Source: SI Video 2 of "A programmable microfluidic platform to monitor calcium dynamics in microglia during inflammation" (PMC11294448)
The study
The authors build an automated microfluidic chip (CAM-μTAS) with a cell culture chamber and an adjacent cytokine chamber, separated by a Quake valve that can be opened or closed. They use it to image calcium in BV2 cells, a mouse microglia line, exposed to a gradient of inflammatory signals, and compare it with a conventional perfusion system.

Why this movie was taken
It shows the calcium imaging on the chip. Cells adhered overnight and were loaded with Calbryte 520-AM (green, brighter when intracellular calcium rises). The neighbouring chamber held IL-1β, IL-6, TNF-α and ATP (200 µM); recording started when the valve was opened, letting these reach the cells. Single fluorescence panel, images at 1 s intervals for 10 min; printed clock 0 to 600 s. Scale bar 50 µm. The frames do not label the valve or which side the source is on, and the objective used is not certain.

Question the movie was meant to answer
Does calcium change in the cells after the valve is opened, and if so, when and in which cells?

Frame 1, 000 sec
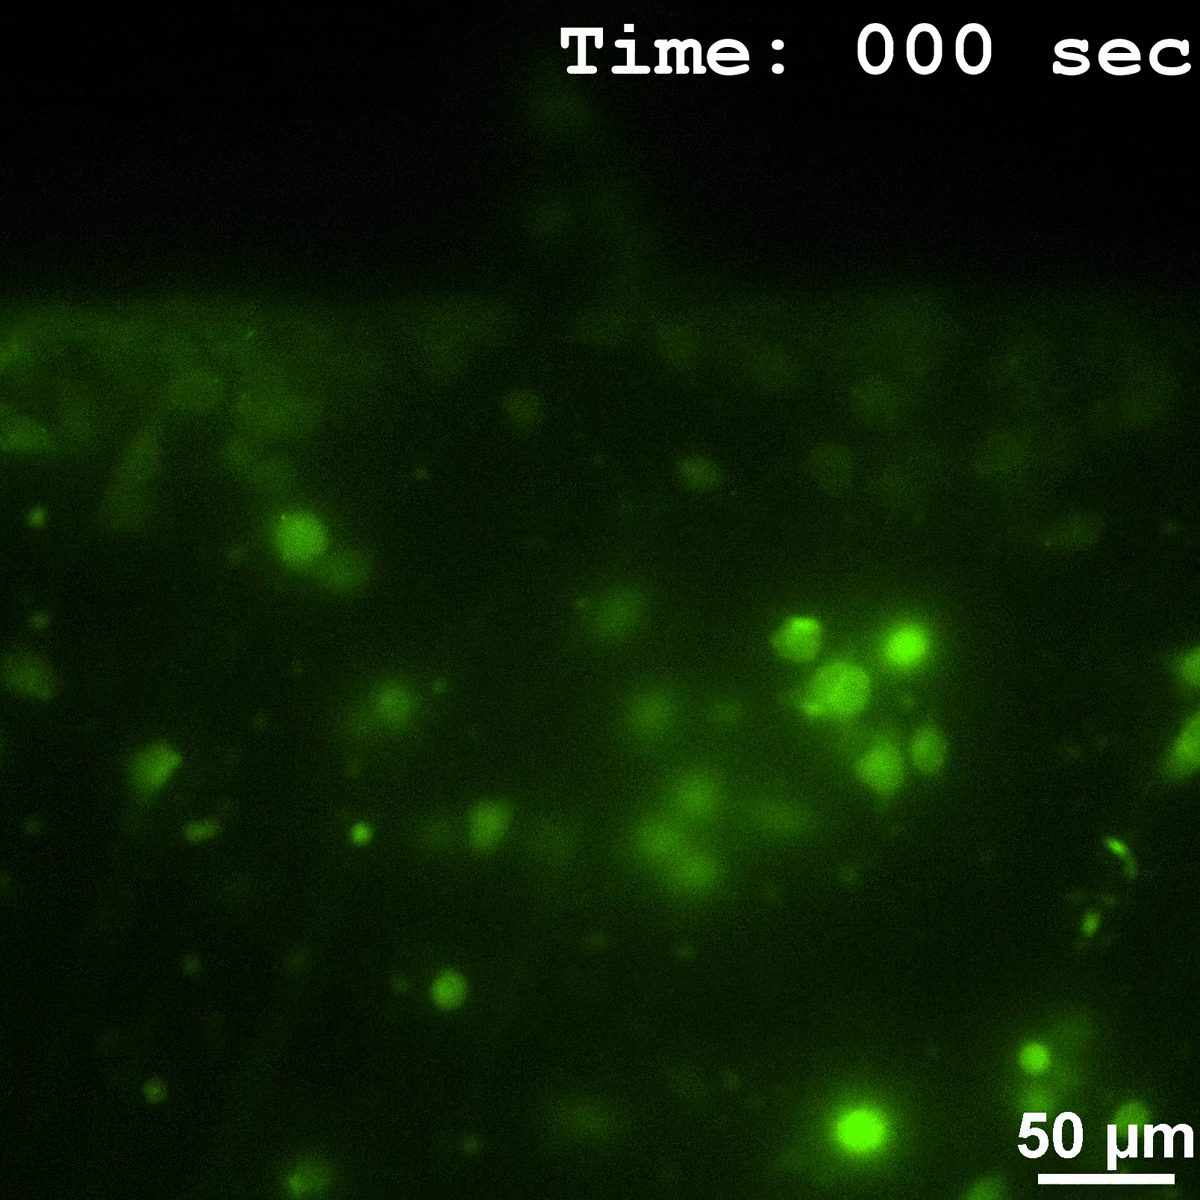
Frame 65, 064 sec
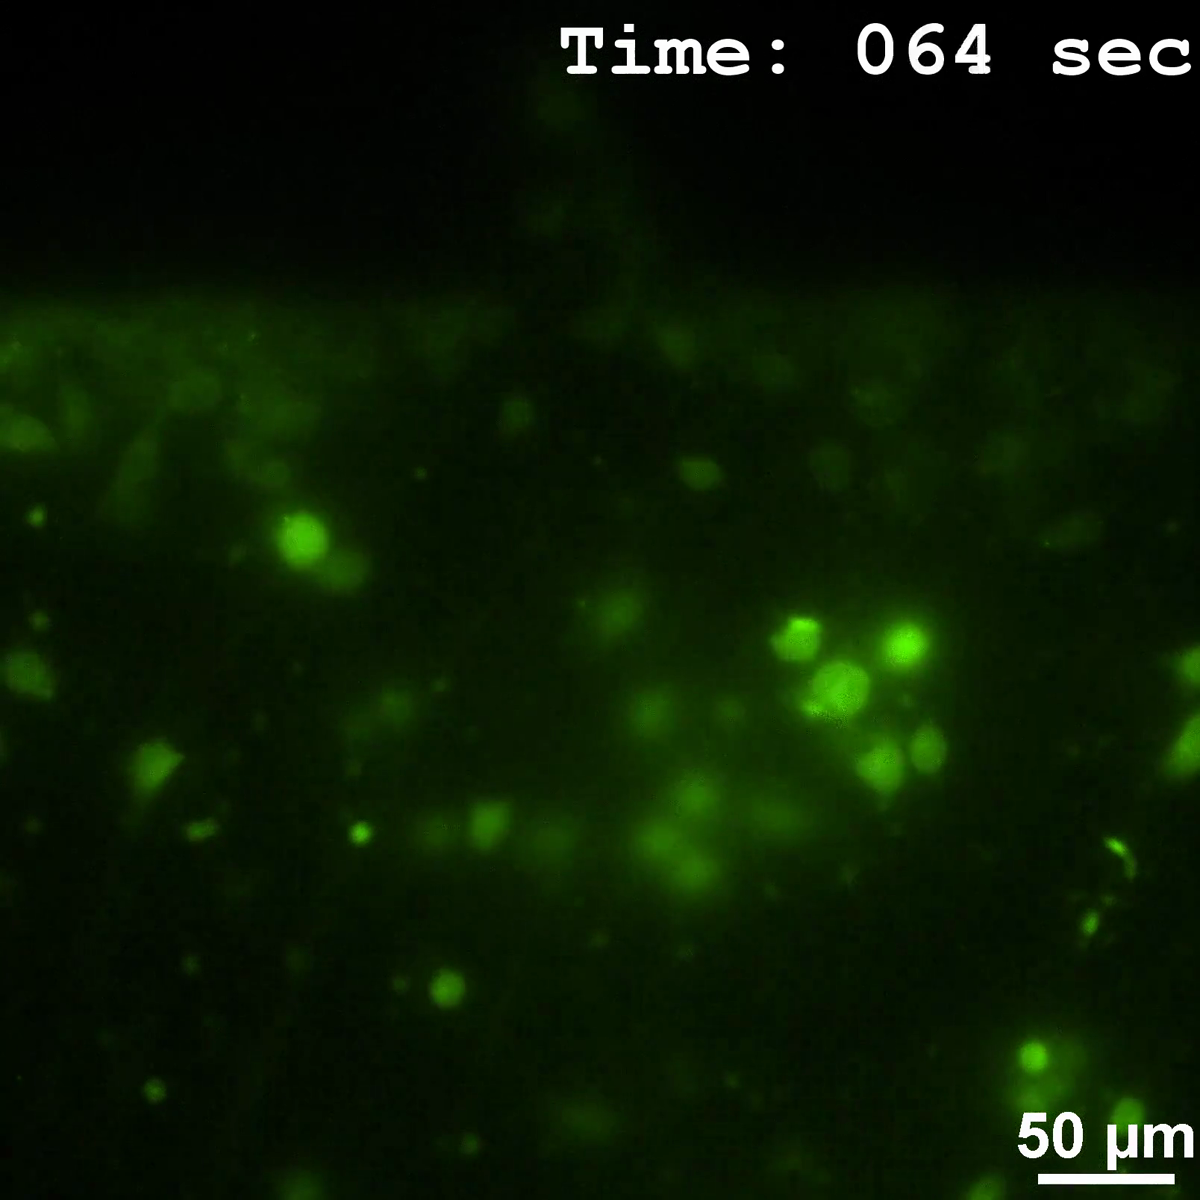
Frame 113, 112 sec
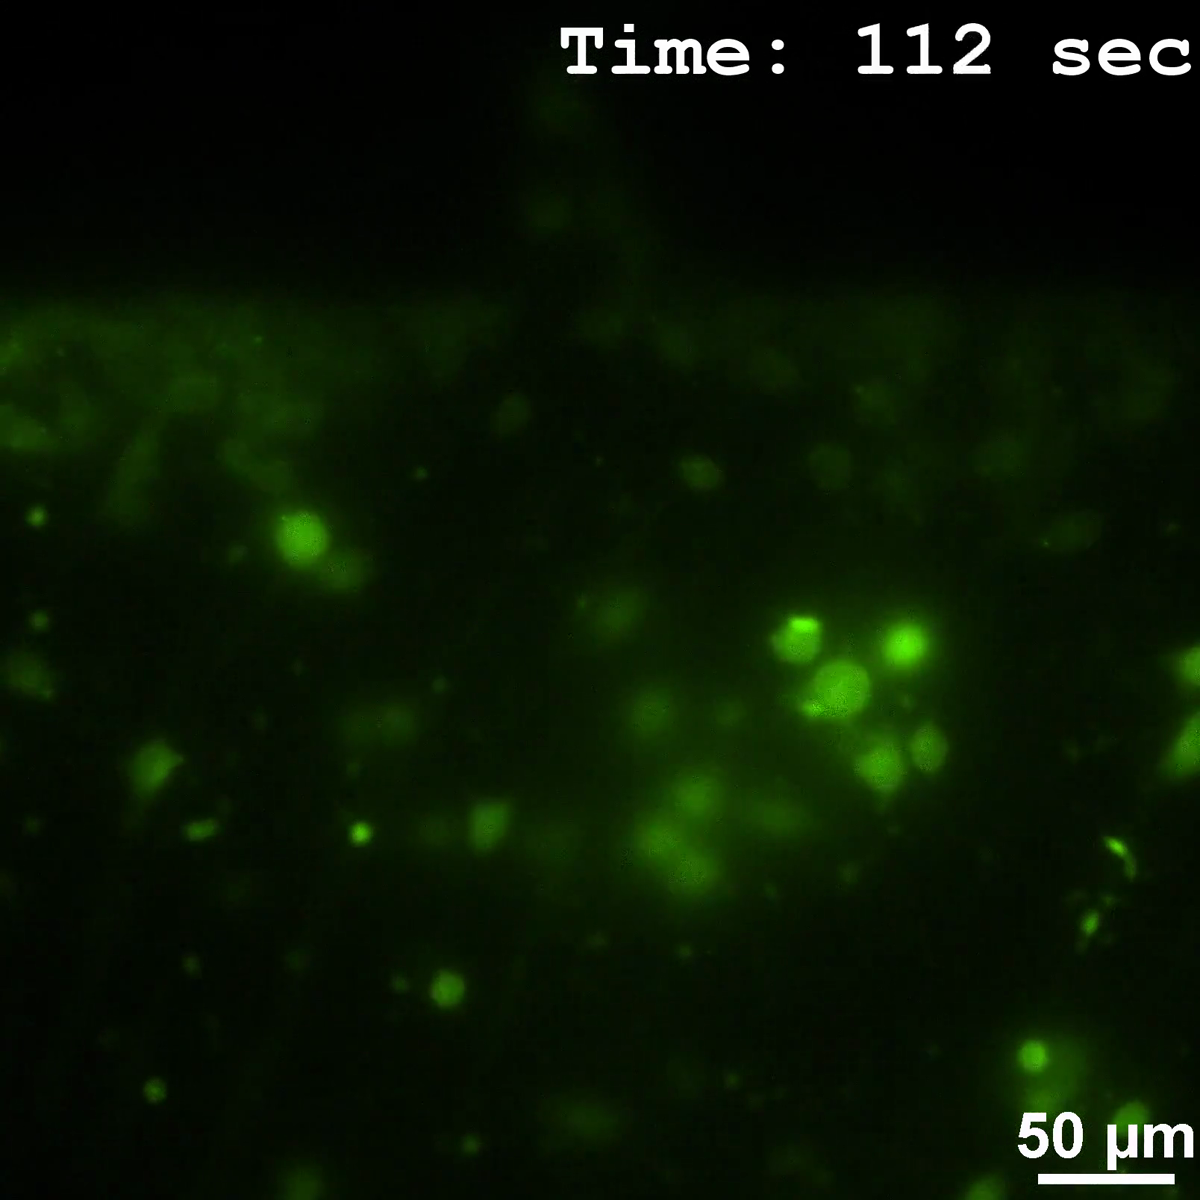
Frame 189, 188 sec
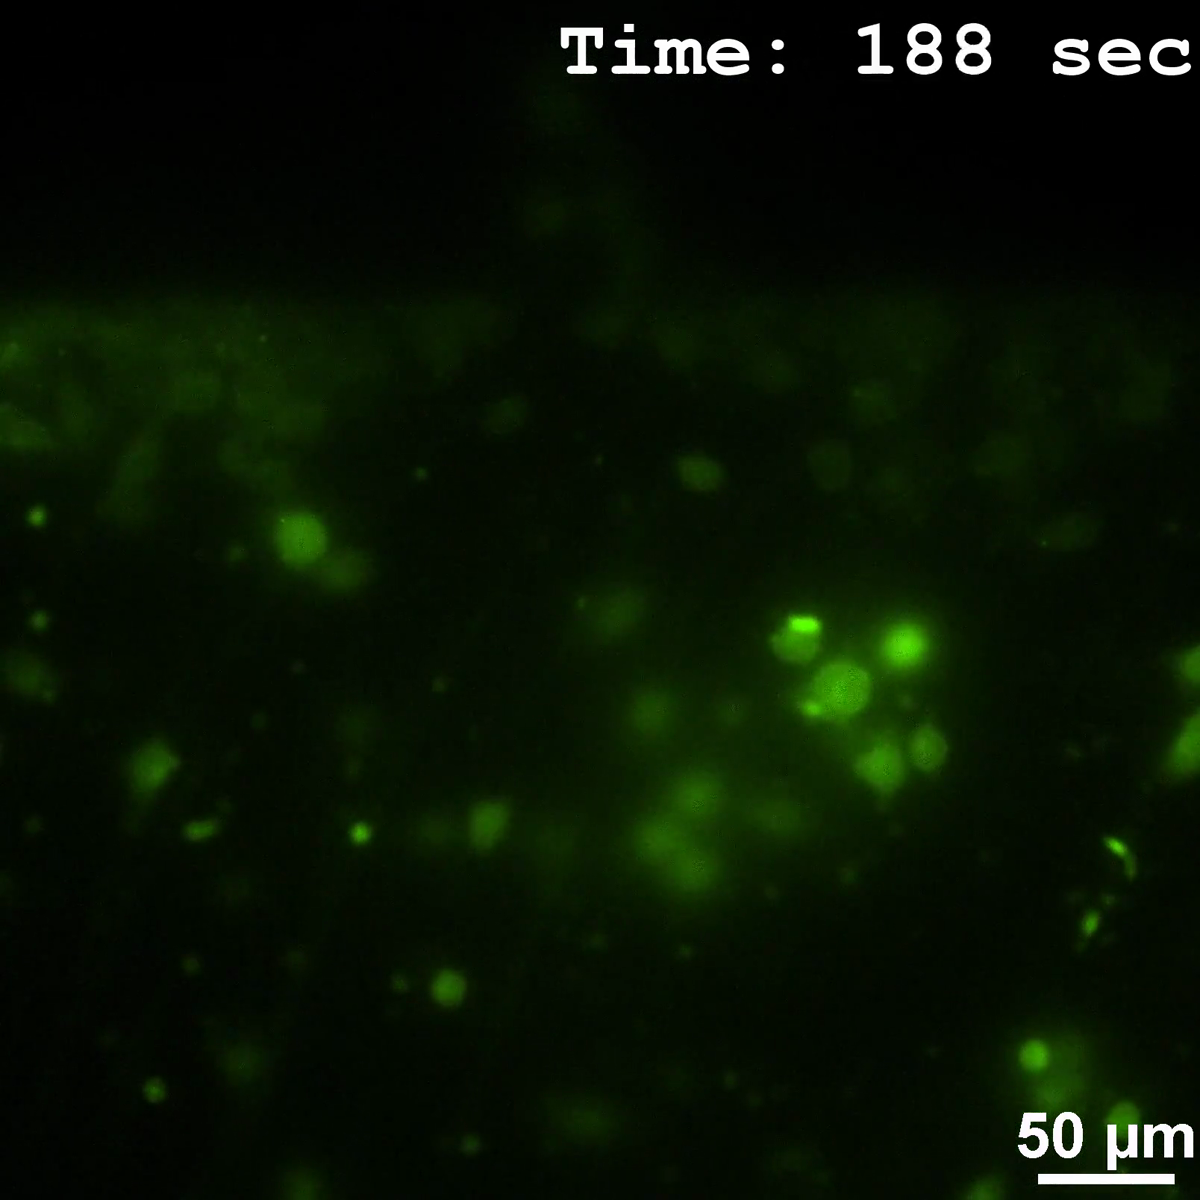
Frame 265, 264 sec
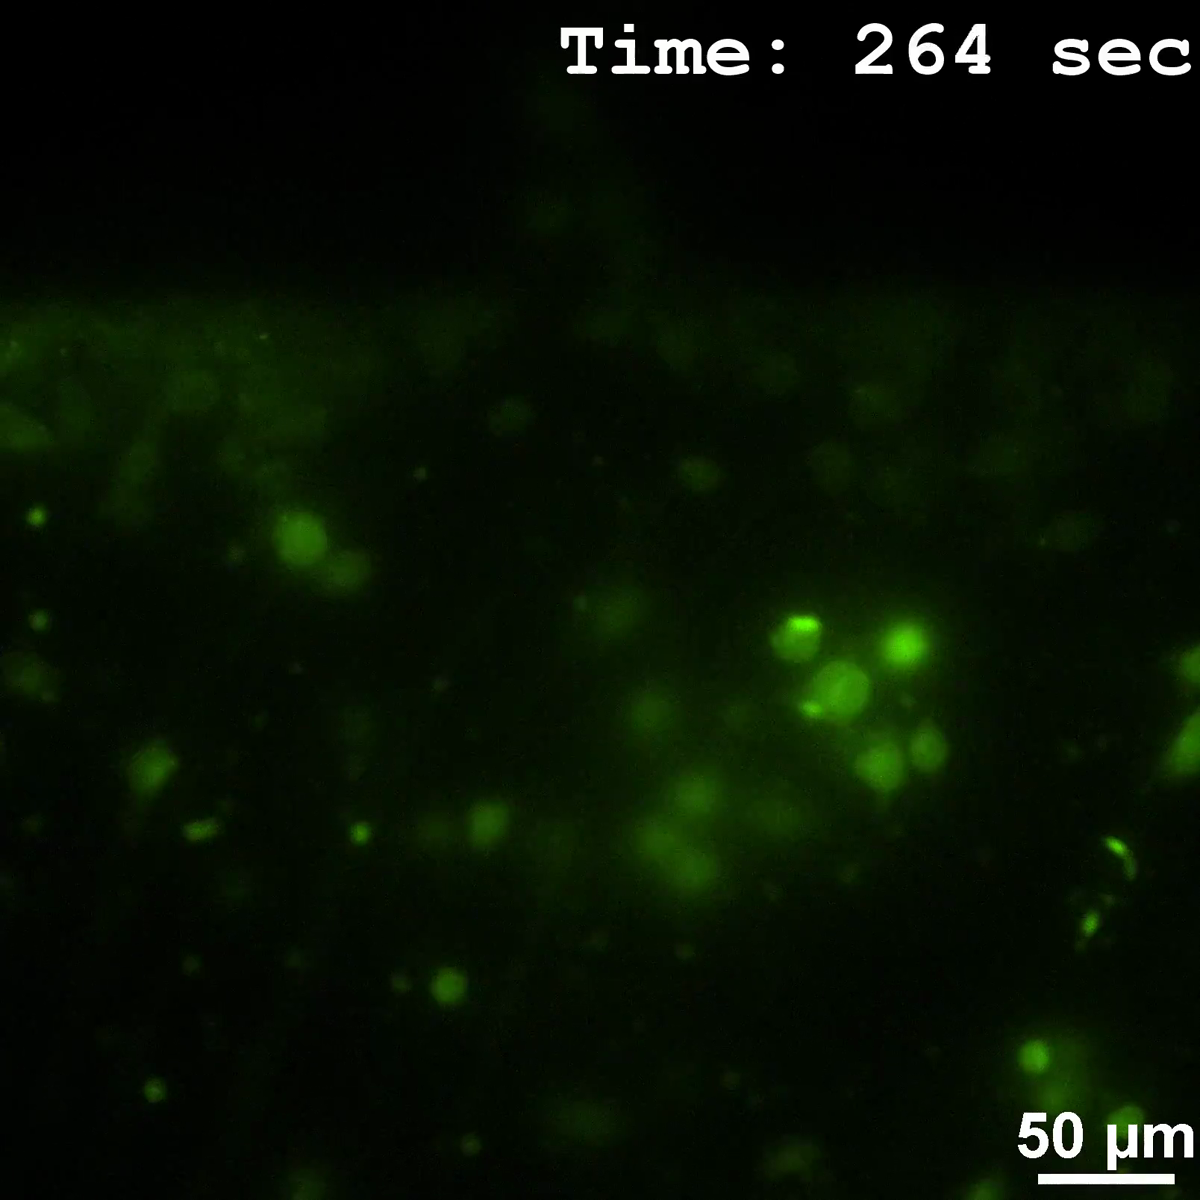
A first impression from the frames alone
First-response times could fit diffusion from the inlet as well as a constant-speed relayed wave. Seen (notes): strip cells rise at 20-22 s, mouth cells by 24 s, a cell about 120 µm away at 30 s and a row about 200 µm away at 38-40 s. Inference: counting from about 22 s, the average speed falls from about 15 µm/s at 120 µm to about 12 µm/s at 200 µm, while distance squared over time is about 1800 and 2200-2500 µm²/s. So few points cannot separate diffusive slowing from a steady wave. Known: ATP is small and diffuses fast enough to travel such distances in tens of seconds, and BV2 relay at about 10 µm/s is reported (PMC5553643). The shape of the arrival curve carries the mechanism, which average speed alone does not.

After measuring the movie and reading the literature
Microglia response timing does not reveal the mechanism
In one movie, microglia further from the channel mouth tend to respond later, but these times cannot tell diffusion, carried flow and cell-to-cell relay apart, and two drifting objects suggest the fluid had begun to move before the first response.

The mechanism cannot be tested here: there is no co-imaged tracer, flow-off control, blocker or second calcium movie. What can be tested is the timing. When ATP and cytokines are let through, microglia nearest the channel mouth light up first and a row about 200 µm inside follows some 18 s later. All four groups of times given by the first reader hold: strip 20.7 s, mouth 21-24 s, a cell at 117 µm at 32 s, the row at 39-40 s. Over 20 early responders, onset rises with distance (rho 0.73; 0.88 for 18 without the left edge). The front is ragged: one cell 247 µm away fires at 26 s, one at 81 µm waits until 39 s, and four within 232 µm first respond after 50 s.

Among 15 early cells in front of the mouth a straight line (10.2 µm/s) beats distance squared by 5.3 AICc units, so for that narrow comparison the reader's 'cannot separate' is slightly too cautious. The preference is fragile. Starting diffusion at the valve, roughly 280 µm upstream, cuts it to 1.5, and adding two late cells, one 303 µm away at 93 s, reverses it. The published BV-2 speed of 10.43 µm/s fits the early cells best, but distal astrocyte waves attributed to passive ATP diffusion run at about 9 µm/s, so speed is not evidence of relay.

Fluid motion is a third candidate. A small particle starts creeping at about 10 s and a floating cell moves off at 14-16 s, both away from the inlet and before the first calcium rise, while 12 of 12 stationary objects stay put. Two later tracks go the same way. That this is valve-driven bulk flow is inference from two early objects; detachment into existing flow is not excluded, and flow near the mouth was not measured. Diffusion-only models fit the early cells about as well as models with flow. Spreading injection also gives distance squared proportional to time, so the suggested fit alone could not isolate diffusion.

The paper already reports this location dependence from this field. Its r=0.76 falls to about 0.57 without one distant cell by my digitisation. I saw no transport model there and no mention of residual flow.

Verdict: observation confirmed; interpretation partly supported. The most likely cause is ordinary delivery of ATP from the source (about 80%), probably with some flow (about 60%). Relay (about 10%) is not excluded. An ATP-sized tracer, a flow control and blockers would decide.

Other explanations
1. Pure diffusion of delivered ATP: about 20%. For: diffusion-only radial models do as well as flow models on early cells (rmse 4.75); d-squared better once late cells are added. Against: d-squared from the mouth is worse than a line by 5.3 AICc on 15 early cells and puts the mouth at 26.4 s, later than mouth cells respond; from the valve it needs k about 8300 µm²/s, a very low threshold ignoring dilution; objects are seen drifting.
2. Regenerative ATP relay at constant speed: about 10%. For: slope 10.2 µm/s; fixing 10.43 µm/s gives rmse 3.69 s with only t0 free, the best of all fits on early cells. Against: 200 µM ATP is supplied anyway; cells at 81 and 164 µm fire at 39.2 and 41.4 s, with or after the 200 µm row; 4 near cells first fire after 50 s; the 303 µm cell at 93 s is about 43 s late. No blocker.
3. Shear or mechanical response to flow onset: about 5%. Motion starts at 10-16 s but onsets spread over 21-42 s with distance; could explain the left-edge cell. Untested.
4. Imaging artefact or moving cells taken for responses: below 2% for the main wave; reference objects are still (12 of 12) and traces are sharp transients in place.

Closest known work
Nearest: PMC11294448 (opened), the source paper: same movie and field, location-dependent latency already reported; what is left is only that its curve does not identify the transport mechanism, and that two objects drift before the first response.
PMC10793498 (passages opened): preprint, same result.
PMC5553643 (passages opened): BV-2 waves after a mechanical poke, 10.43±2.66 µm/s, ATP/ADP, P2Y12/13, about 0.3 µM sensed; no ATP source chamber. It describes release from the stimulated cell and diffusion to neighbours, so it does not itself prove relay.
PMC5640625 (passages opened): distal astrocyte waves at about 9 µm/s attributed to passive ATP diffusion without regeneration; similar speed does not imply relay.
PMC9586480 (passages opened): plant calcium waves explained by diffusion plus bulk flow, tested with a tracer; closest idea, other organism.
PMC7781602 (passages opened): theory of diffusion against constant-speed relay.
PMC6190056 (passages opened): ATP delivered by microchannel flow and dispersion with shear, endothelial calcium.
Search results only: PMC2857883, PMC7914997.

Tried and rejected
Depth below the edge instead of radial distance: line still ahead but fits worse (rmse 4.7). Mouth moved to x=300/315 or y=135/148: ranking unchanged, margins vary. Late cells included: ranking flips. Power simulation (15 cells): a truly linear front gives support >2 only about half the time; a truly quadratic one looks this linear in about 1%, which speaks only against d-squared from the mouth. Neighbouring out-of-frame inlets do not bring the left-edge cell much closer (estimate about 230 µm); unexplained. Automatic peak lists included drifting objects, halo and scale-bar pixels, so the fits use a hand-curated list, a possible bias. Particle entries at 24-40 s in a check jump to another cell; a check follows it to about 32 s. An 80-92 s track near where the bright cell left was not counted. The general mover search failed its own positive control. Stage drift rejected (12 of 12 references still).

